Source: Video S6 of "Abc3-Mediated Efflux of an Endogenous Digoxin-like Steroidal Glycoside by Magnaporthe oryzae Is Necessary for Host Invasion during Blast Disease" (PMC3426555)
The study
The authors look for the natural substrate of a fungal ABC transporter, Abc3, using fission yeast (Schizosaccharomyces pombe) as a test cell, and ask what that substrate does inside cells. Part of the work concerns Tef2, a translation elongation factor (eEF1A2) whose relatives in other organisms are reported to bind actin filaments.

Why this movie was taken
It shows living S. pombe cells lacking the tef2 gene (tef2Δ), to be compared with solvent-treated wild-type cells and with treated wild-type cells in companion movies. The single grey channel is a GFP-based F-actin label (GFP-CHD, from the Rng2 protein, or Lifeact-GFP; which one is used here is not stated); brighter means more labelled F-actin. Spinning disk confocal time-lapse; the methods give z-stacks covering 4.5 µm in 0.5 µm steps, every 2 min over 2 h. The file has 38 frames, so its exact time span is uncertain. One panel, no printed clock or scale bar.

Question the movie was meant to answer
In cells without Tef2, where is F-actin found, what forms does it take, and how do these and the cells change over time?

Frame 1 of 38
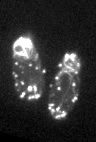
Fission yeast normally divides its F-actin among three structures. Arp2/3-built patches drive endocytosis at growing tips, formin-built cables carry secretory cargo along the cell, and a myosin-containing ring forms at mid-cell for division. All three draw on one actin pool, so a change in bundling or turnover can shift filaments from one to another. eEF1A delivers aminoacyl-tRNA to ribosomes, and in other organisms it also binds and bundles actin. The movie therefore asks what the F-actin network does without Tef2, though a defect could also reflect altered translation.

Both tef2Δ cells still build patches, seen as bright dots clustered at tips and scattered along the sides, and neither shows a medial ring, so both are probably in interphase. The less affected cell has patches at both ends and thin cables running lengthwise, which thicken and curl near one end and arch around a dark space, perhaps a nucleus or vacuole. Its neighbour has packed F-actin into a massive cap at one tip, with thick bundles enclosing a label-poor pocket, while the opposite tip keeps discrete patches and the cell body has few clear cables. Such a mass suggests excessive bundling or poor disassembly, but one frame cannot separate these, and the saturated label hides its inner structure.

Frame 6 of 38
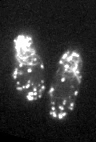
The F-actin in both tef2Δ cells is being rebuilt continuously, but its lopsided distribution persists. The heavily affected cell keeps its dense cap at the same tip while the inside reorganises: the label-poor pocket is lost, and curved cables now loop around the base of the cap. These loops lie near the tip and come and go, so they are probably buckled or bundled cables rather than a division ring. This remodelling argues against an inert aggregate and suggests that filaments are still exchanging or sliding within a crowded, bundled network.

The neighbour shows a milder version of this asymmetry. Its cables knot, fan out and converge on different sides of one end, while the opposite end has mostly patches, so its earlier lengthwise cables were not a stable array. Patches change position throughout both cells. In wild-type yeast each lasts well under a minute, so these are probably new endocytic sites, meaning that patch assembly continues without Tef2.

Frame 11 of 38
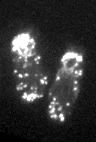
The milder tef2Δ cell condenses the F-actin already held near its more affected end and so begins to resemble its neighbour. Knotted cables give way to curved loops below that tip, and now a dense crescent caps the tip above a ring around a label-poor space. The share of label in that end stays at about 37%, so this is a local rearrangement rather than a draining of actin from the rest of the cell. The crescent is new and could be transient. Because the ring is small, off-centre and changing, it is probably cables bent around an organelle such as a vacuole, not a division ring. The same cell briefly runs lengthwise cables along the sides of its other half, so curling is local too. Curled cables could be overgrown, over-bundled or poorly tensioned, and passing loops also occur in the solvent-treated wild-type companion, so curling alone does not report the loss of Tef2.

The heavily affected cell keeps its cap while the basal loops thin, and small gaps reopen within it, so the pocket I called lost is intermittent. Patches keep rearranging along the sides and crowding the opposite tip in both cells, so the local accumulation has not visibly starved patch assembly of actin.

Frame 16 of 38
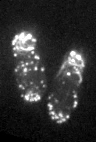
The accumulated F-actin at the affected tips is being taken apart and rebuilt while keeping its place. In the heavily affected tef2Δ cell, the cap stays dense for most of this interval, then loosens to show bright patches around curved bundles, including a thick arc across its base. It is therefore a crowded mixture of patches and cables, not one solid mass. Patches at the opposite tip stay bright, so bleaching alone is unlikely to explain the opening, though a focus shift could contribute.

In the milder cell, the crescent and ring break up quickly into looped mesh, a dense cap re-forms, and it then disperses into a few large foci with cables running back along both sides. The crescent was thus transient, but the tip's tendency to accumulate F-actin recurs. A long side cable and arching filaments briefly appear toward the other end, so cable assembly is not confined to the affected tip. Formins there probably still nucleate cables, with their bundling or turnover poorly balanced. Neither cell forms a medial ring, but both keep growing: each is now about 9% longer than at the start, so new wall is still being delivered to the tips.

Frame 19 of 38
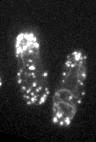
The milder tef2Δ cell shifts its looped F-actin from the affected tip toward the opposite half, so cable curling is not tied to one end. A dense cap re-forms with a closed loop just beneath it; then the cap thins to clustered patches as a large, thin loop appears in the other half. That loop gives way to two arches crossing the cell near the far tip. Cables probably grow long and buckle against the cortex or wrap a nucleus or vacuole. Whether one loop slides or new ones assemble cannot be told at this sampling. They are off-centre and change shape, unlike a settled division ring.

The heavily affected cell keeps its cap, with a small gap reopening, while patches at its opposite tip spread from a tight cluster along the sides. Endocytic sites may be less focused there, though the cell also shifts, so a change of orientation could contribute. My earlier view of a preferred accumulating tip now fits this cell better than its neighbour.

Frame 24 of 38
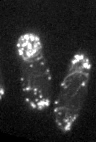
The milder tef2Δ cell dismantles its far-end arches within one frame interval and routes fairly straight cables lengthwise along that half, while a transverse bundle lies below the originally affected tip. Straight and bent cables therefore coexist in one cell. A long bent cable then curves around the far tip and is lost in turn, side cables persist for a frame more, and thick transverse bundles gather below the affected tip before giving way to a broad arch, with a smaller one near the other tip. The shift to the opposite half that I noted was therefore temporary. Cable assembly seems intact without Tef2, while each layout lasts only a few minutes.

The heavily affected cell's cap now resolves into a dome of many separate patches with curved bundles along its base. This suggests much of the mass is crowded endocytic actin, though patches and cables overlap there. The basal band recurs, so a misplaced ring is possible, but it changes shape and shows no clear constriction. Patches at the opposite tip regroup after their spread, so that end can still focus endocytic sites.

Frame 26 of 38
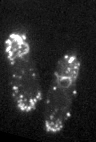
The milder tef2Δ cell first replaces its broad arch with a lengthwise network running through most of the cell, its most extended so far, although a curved strand remains near the far tip. One frame later that network is largely out of sight and a compact closed loop lies below the originally affected tip, with a strand joining it to the side cortex. The field jumps at this moment, so part of the network may have left the focal planes rather than disassembled. The loop spans only about half the cell's width and has no precursor ring, so it is probably a coiled cable bundle or one wrapped around a vacuole, not a division ring. Cable assembly is thus vigorous, while any one layout is short-lived.

The heavily affected cell loses its basal band as the patch dome opens into a cortical rim of patches and a thick curved bundle around a label-poor interior, which weakens the misplaced-ring idea. Patches at both cells' opposite tips now line the cortex in crescents, as expected of endocytic sites. The same field jump could exaggerate the hollowing and hide cortical cables.

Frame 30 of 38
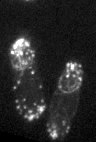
The milder tef2Δ cell again keeps curled and straight cables at once, in different halves. Its compact loop is squeezed into a narrow coil, replaced by a broad arch and crossing strands, and then rebuilt as a loop spanning most of the cell width below the originally affected tip. Meanwhile fine cables run lengthwise along the far half. A tilted division ring could look similar, but this loop has internal strands and a shape that changes every frame, so cables turning back around an organelle remain likelier.

The heavily affected cell briefly closes its cap into a thick rim, then separates it into patches above a mesh of thin cables, before patches crowd one flank and finally the apex. Both cells now curl cables mainly near one tip, perhaps because formin-nucleated cables there fail to extend past some local obstacle or are poorly straightened by myosin pulling; fission yeast lacking the cargo motor Myo52 have curled and bundled cables (PMC8015250). Both cells have also grown, by about 22% and 13% since the start, and patches in their middle third have become fewer than early on, although dimmer label may hide some. Endocytic actin is thus becoming more confined to the tips.

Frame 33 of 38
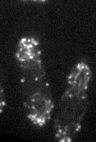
The heavily affected tef2Δ cell now curls cables at both ends. From its cap it first sends down short, fairly straight bundles. It then bends thick bundles into a loop around the tip's patches, crossing a second arch, while a fine side cable runs toward the opposite end. One frame later the thick loop is gone, leaving separate patches over faint curved strands. Meanwhile the opposite end passes from diffuse mesh to curved strands and patches around a label-poor space. Its cap has dimmed while the opposite end holds its label, so the two tips are becoming more alike. Curling can therefore arise at either tip; wild-type companions also form loops, so what may be unusual here is how often cables curl where F-actin is densest.

The milder cell loses its wide loop within one frame, which further weakens the division-ring reading. It briefly runs cables from the affected tip along both sides to the far end, then keeps mainly shorter, thick cables near that tip. Long cables can still form but do not persist, fitting poor stabilisation, although focus shifts could hide some. Patches persist at both tips.

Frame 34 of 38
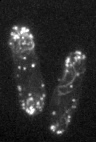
The milder tef2Δ cell now gives the clearest view yet of a long cable failing to stay straight. Its short, thick, fairly straight cables near the affected tip are replaced within one interval by a sinuous cable that runs to about mid-cell, meets the side cortex and appears to double back as an open hairpin. Its apparent continuity with the tip cable argues against a division ring, although two overlapping cables could look similar. The cable probably grew from tip formins and then buckled, or was poorly tensioned by myosin. Because it turns at mid-cell, a fixed obstacle near the tip, as I suggested earlier, is less likely.

The heavily affected cell again bends a thick bundle along one flank of its cap, around several patches, so its loop loss was brief. At the opposite end, the broad curved strands give way to a small loop among patches, while separate patches dot the cell body. Endocytic actin thus remains active but incompletely confined to tips.

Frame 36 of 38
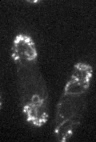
The heavily affected tef2Δ cell now builds curled, crowded F-actin at both ends, so its lopsidedness is much weaker, though the cap remains somewhat richer. Its cap first sends bundles down both flanks, while the opposite end forms a mesh with thick strands across the cell. One interval later that mesh is reorganised into a small closed ring at its inner edge, above a cortical crescent of patches. At roughly a quarter of the cell's width, the ring is far too small for a division ring; it is probably a coiled cable or one wrapped around a vacuole.

The milder cell loses its hairpin within one interval, briefly runs thin cables from a bent bundle toward mid-cell, then bends F-actin into an arch below the affected tip and another near the far end. Cables thus keep forming without lasting alignment. Both cells still grow, now about 35% and 20% longer than at the start, so disordered cables have not stopped tip extension. This fits other work in which polarised secretion in fission yeast can do without cables and type V myosins (PMC3386988). Mid-cell patches stay sparse, continuing an earlier decline, while the hollow look of both tips may partly reflect a focus change.

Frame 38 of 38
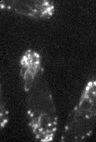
The heavily affected tef2Δ cell unfolds its cap network into cables that still fail to run the length of the cell. A thick band first re-forms across the cap's base around a label-poor interior, with one thin cable leaving it. The band then gives way to several bundles trailing from crowded patches, the longest apparently turning back as a narrow hairpin. The milder cell showed a similar hairpin, so buckling or poor tension may act in both. At the opposite end, the small ring is lost within one interval to a broad, angular arch, then a hooked cable among patches, so it was no lasting structure.

The milder cell swaps its arches for straighter bundles from the affected tip, then a side cable and mesh; it is partly out of view. A third cell, only partly in view, carries mostly lengthwise cables behind a patch-rich tip, so cable layout may differ between cells. Patches persist. Neither followed cell builds a division ring, but both have lengthened, so they were probably growing through interphase rather than blocked in division. Without Tef2, actin assembly and tip growth continue while cables keep changing layout; whether that layout is abnormal needs matched wild-type cells in interphase.

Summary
Fission yeast draws Arp2/3-built endocytic patches and formin-built transport cables from one actin pool. Without Tef2, both structures still assembled and both followed cells grew, but F-actin was lopsided and cable layout kept changing. Times assume 2-min intervals, which this file does not confirm. At 0 min (frame 1) one cell held a massive F-actin cap at one tip, while its neighbour had lengthwise and curled cables. By 30 min (frame 16) the cap had opened into patches and curved bundles, so it was not an inert aggregate. At 50 min (frame 26) the neighbour formed a compact closed loop, soon remodelled. By 64 min (frame 33) the heavily affected cell had curved strands at both ends. At 74 min (frame 38) its cap trailed bundles, one apparently a hairpin. Patches persisted at tips but became sparser at mid-cell. By about 70 min (frames 34 to 36) the cells were roughly 35% and 20% longer than at the start; neither divided. Excess bundling, slow turnover or weak myosin pulling could each explain the curling; cells lacking Myo52 also have curled, bundled cables (PMC8015250).

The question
The movie partly answers it. In tef2Δ cells, F-actin forms patches, mostly at tips but also along the sides (frames 1 and 16), and cables that are straight, curled, looped or bundled. The densest accumulation is the cap (frame 1), which later loosens (frames 16, 33 and 38). Loops and hairpins (frames 26 and 38) usually change within one or two frames, while tip patch clusters recur throughout. No convincing division ring forms. The companion movies limit what is distinctive. Solvent-treated wild-type cells also show curled cables and loops, but spread patches over both ends and have no such one-sided cap; the main ATS-treated wild-type cell has a dense, looped cap at one tip, as here. Most of the wild-type control covers division, however, so growing cells are poorly matched. The movie cannot show whether Tef2 acts on actin directly or through translation, and few cells, coarse sampling, drift, dimming and focus changes also limit it.

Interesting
Closed loops form around label-poor spaces (frame 26; curved strands in frame 33). Cables may wrap a vacuole or nucleus, coil on themselves, or form stray ring-like assemblies. I am confident the loops exist, but unsure of their cause, and wild-type cells make some too. Vacuole, nuclear and myosin light chain (Rlc1) markers, imaged in 3D every few seconds, would separate these and allow loop frequency to be compared.

The heavily affected cell's cap weakens while its opposite end keeps its label and gains curved F-actin (frames 1, 33 and 38); the cap remains the richer end. Uniform bleaching would dim both ends, so polarity machinery might be shifting actin between tips, although saturation and focus could contribute. My confidence is moderate. Measuring unsaturated whole-cell z-summed actin alongside active Cdc42 or the formin For3 would test it.

Both cells elongate steadily despite disordered cables, and I am fairly confident of this because dividing wild-type cells measured the same way keep a nearly constant length. Secretion may reach the tips without ordered cables, as other work on fission yeast allows (PMC3386988). The absence of division probably reflects cell size: both begin clearly shorter than the dividing control cells, if magnifications match. Longer recordings with wall staining, and a Tef2 mutant that translates but binds actin poorly, would test growth and division.

